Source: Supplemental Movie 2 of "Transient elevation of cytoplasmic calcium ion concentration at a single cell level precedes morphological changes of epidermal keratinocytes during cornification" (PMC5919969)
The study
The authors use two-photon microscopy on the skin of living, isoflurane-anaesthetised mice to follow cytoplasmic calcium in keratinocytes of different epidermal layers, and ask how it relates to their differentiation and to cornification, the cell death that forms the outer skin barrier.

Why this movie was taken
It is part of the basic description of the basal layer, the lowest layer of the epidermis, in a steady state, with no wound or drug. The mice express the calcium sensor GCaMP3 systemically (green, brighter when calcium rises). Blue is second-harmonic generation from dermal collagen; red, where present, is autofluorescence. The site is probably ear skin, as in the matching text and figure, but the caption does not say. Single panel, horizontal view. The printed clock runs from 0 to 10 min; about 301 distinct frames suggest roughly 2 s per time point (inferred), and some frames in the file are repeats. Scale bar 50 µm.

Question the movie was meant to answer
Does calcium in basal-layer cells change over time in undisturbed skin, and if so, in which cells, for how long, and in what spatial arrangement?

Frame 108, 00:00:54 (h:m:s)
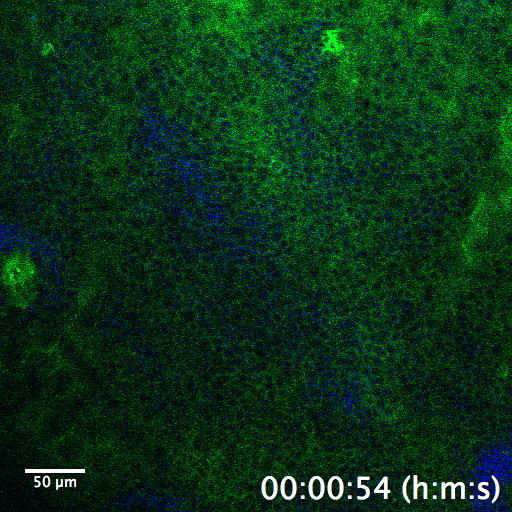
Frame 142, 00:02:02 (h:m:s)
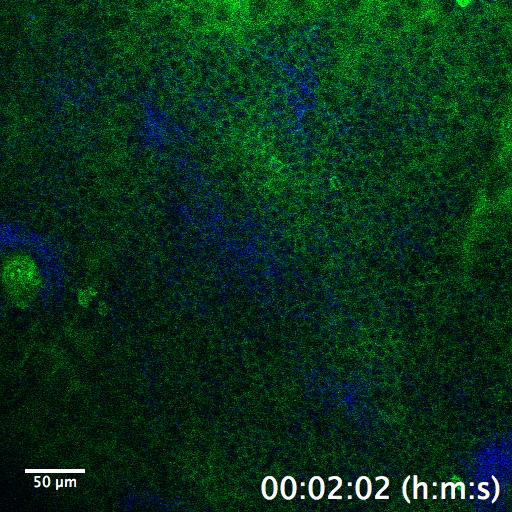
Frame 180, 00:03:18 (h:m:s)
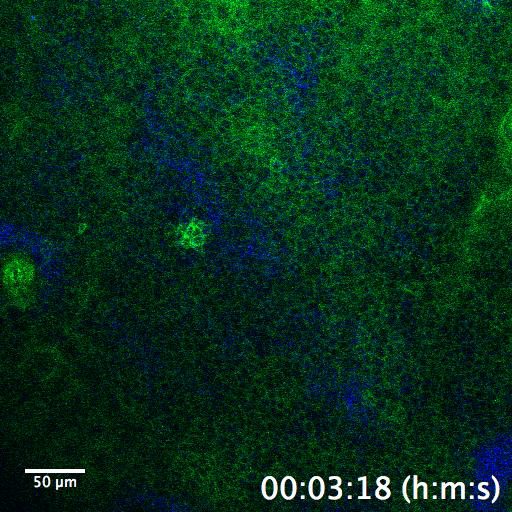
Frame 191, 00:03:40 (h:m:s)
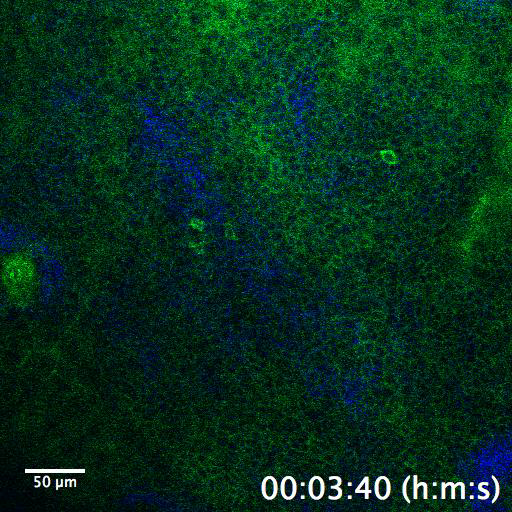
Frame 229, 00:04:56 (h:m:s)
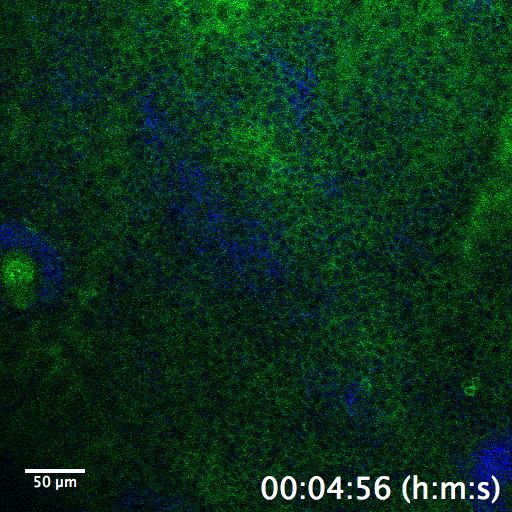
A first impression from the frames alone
A tiny basal hotspot fires about ten times, as a single ring-shaped cell or with the same few neighbours. The contact sheets show raised GCaMP3 at nearly the same place at 0:50, 2:50, 3:08, 5:24, 6:58, 7:24 and 7:38. The notes add further flashes at 0:30, 1:04 and 3:46, while most of the sheet never fires visibly. The site switches between solo and group modes: solo at 6:56-7:10, then a starter at 7:20 followed by neighbours. This suggests a lasting difference in excitability plus a variable threshold for passing the signal on. Cell-cycle stage, primed IP3 receptors, a local ATP source or contact with a nerve ending are all possible causes (inference).

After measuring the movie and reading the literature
One spot of skin cells flashes ten times
In one movie of resting mouse ear skin, one spot in the deepest epidermal layer flashed with calcium ten times in under eight minutes, nearly always including the same small element, with up to three neighbours joining in changing combinations.

Basal keratinocytes in resting mouse skin mostly flash once or not at all in ten minutes. Does one spot beside a collagen patch fire about ten times, and is it one cell?

What could not be tested comes first. Imaging every 2 s cannot tell who starts most events, and no label identifies cell type, coupling or cell cycle. No trigger or mechanism is therefore shown.

The spot is real. The recording is stable to 0.2 pixel, without repeated frames in its timed part. Ten flashes start between 30 and 440 s. With all 252 event footprints placed at random, overlap never exceeds six; here it is nine, and other sites reach at most five. The ring-cell mask has the most events of 1,212 cells.

The cast differs from the first description. The ring cell (A) joins 7 of 10 flashes. A small wedge touching it (B, about half its area) joins 10 of 10, or 9 under stricter thresholds. Two neighbours (C, D) join four and three. Combinations vary from B alone to all four, and group events recur, so there is no simple switch from solo to group.

Several measurements go against calling B the trigger. Of eight multi-cell events, B leads robustly in one; six or seven are ties. A outlasts B and flickers once without it. B's brightness does not significantly predict how many neighbours join (rho 0.42, p 0.23). A lasting difference is not supported either: the site is silent after 460 s and stays dark while a 13-cell event passes within about 11 um of A's centre.

The best reading is a temporarily excitable group with one near-constant member. B may be a small or tilted keratinocyte, as a nucleus-like hole in the red image suggests, or another cell type. Laser stress is unlikely at the listed 38.8 mW, but the authors' own plot shows clustered spikes rising steeply at high power.

None of three testable companion movies has such a site: this is one site in one field.

The source paper already says that spikes of all patterns recur in the same cells and plots repeat counts. Moore et al. 2023, the nearest paper opened, report single cells and a three-cell cluster that spike repeatedly, a role for G2 cells in initiation, and no fixed hotspots over 24 h. What remains is a small addition: one near-constant member with changing partners. Faster imaging with a cell-type and cell-cycle label would settle its role.

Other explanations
1. Common local drive (for example ATP) to several excitable cells, no trigger cell. For: 6-7 of 8 multi-cell starts are ties; A can re-flicker alone. Against: B fires with A dark at 170 s. 0.2.
2. A non-keratinocyte at B (nerve ending, Langerhans cell, T cell, dermal process). For: systemic GCaMP3, small filled shape, authors suggest dermal-cell stimulation for clusters around an oval bright cell. Against: no lasting bright cell seen here; nucleus-like hole; nerve rises in control epidermis were seen only with pruning. 0.15.
3. Laser effect. For: the plotted Supplemental Fig. 2 shows clustered spikes rising to roughly 8-13 times above about 130 mW, although the text calls the frequencies not linearly correlated with power. Against: the listed power is 38.8 mW, where the curve is near 1; the power for this movie is not stated separately. 0.08.
4. Chance overlap: rejected, below 0.01.
5. Drift, focus or repeated frames: rejected, below 0.02.
Collagen contact is uninformative: blue level at event sites 28.3, all cells 27.4.

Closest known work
Nearest: PMC10140546 (Moore et al. 2023; opened, passages and legends read, figures not seen). Same: basal layer, 2-s sampling, 66% single and 31% clustered events, a single cell and a three-cell cluster that spike repeatedly, G2 cells needed for normal initiation, no fixed hotspots over 24 h. Left as new: one near-constant member with partners that change between events, at one site.
PMC5919969 (source; opened): repeat spikes in the same cells, Fig. 2c.
PMC10945702 (opened): calcium transients drive radial PGE2 signalling in culture; radial PKA activation in basal epidermis.
PMC6565750 (opened): GCaMP3 in epidermal nerves.
PMC9450890 (abstract only): paced oscillations in fly gut.

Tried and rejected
First NMF run failed on an argument, rerun in a check. Watershed masks mixed A and B, so hand ROIs were used; shifting them by 1 px and changing the threshold keeps B's participation at 9-10 but reduces its clear lead to 1-2 events. B's amplitude as predictor of spread: not significant. Collagen association: none. My earlier statement that the later cluster lay about 20 um away was wrong: its nearest cells are about 11 um from A's centre. Movie 3 unsuitable. Literature search is limited to open-access titles and abstracts.

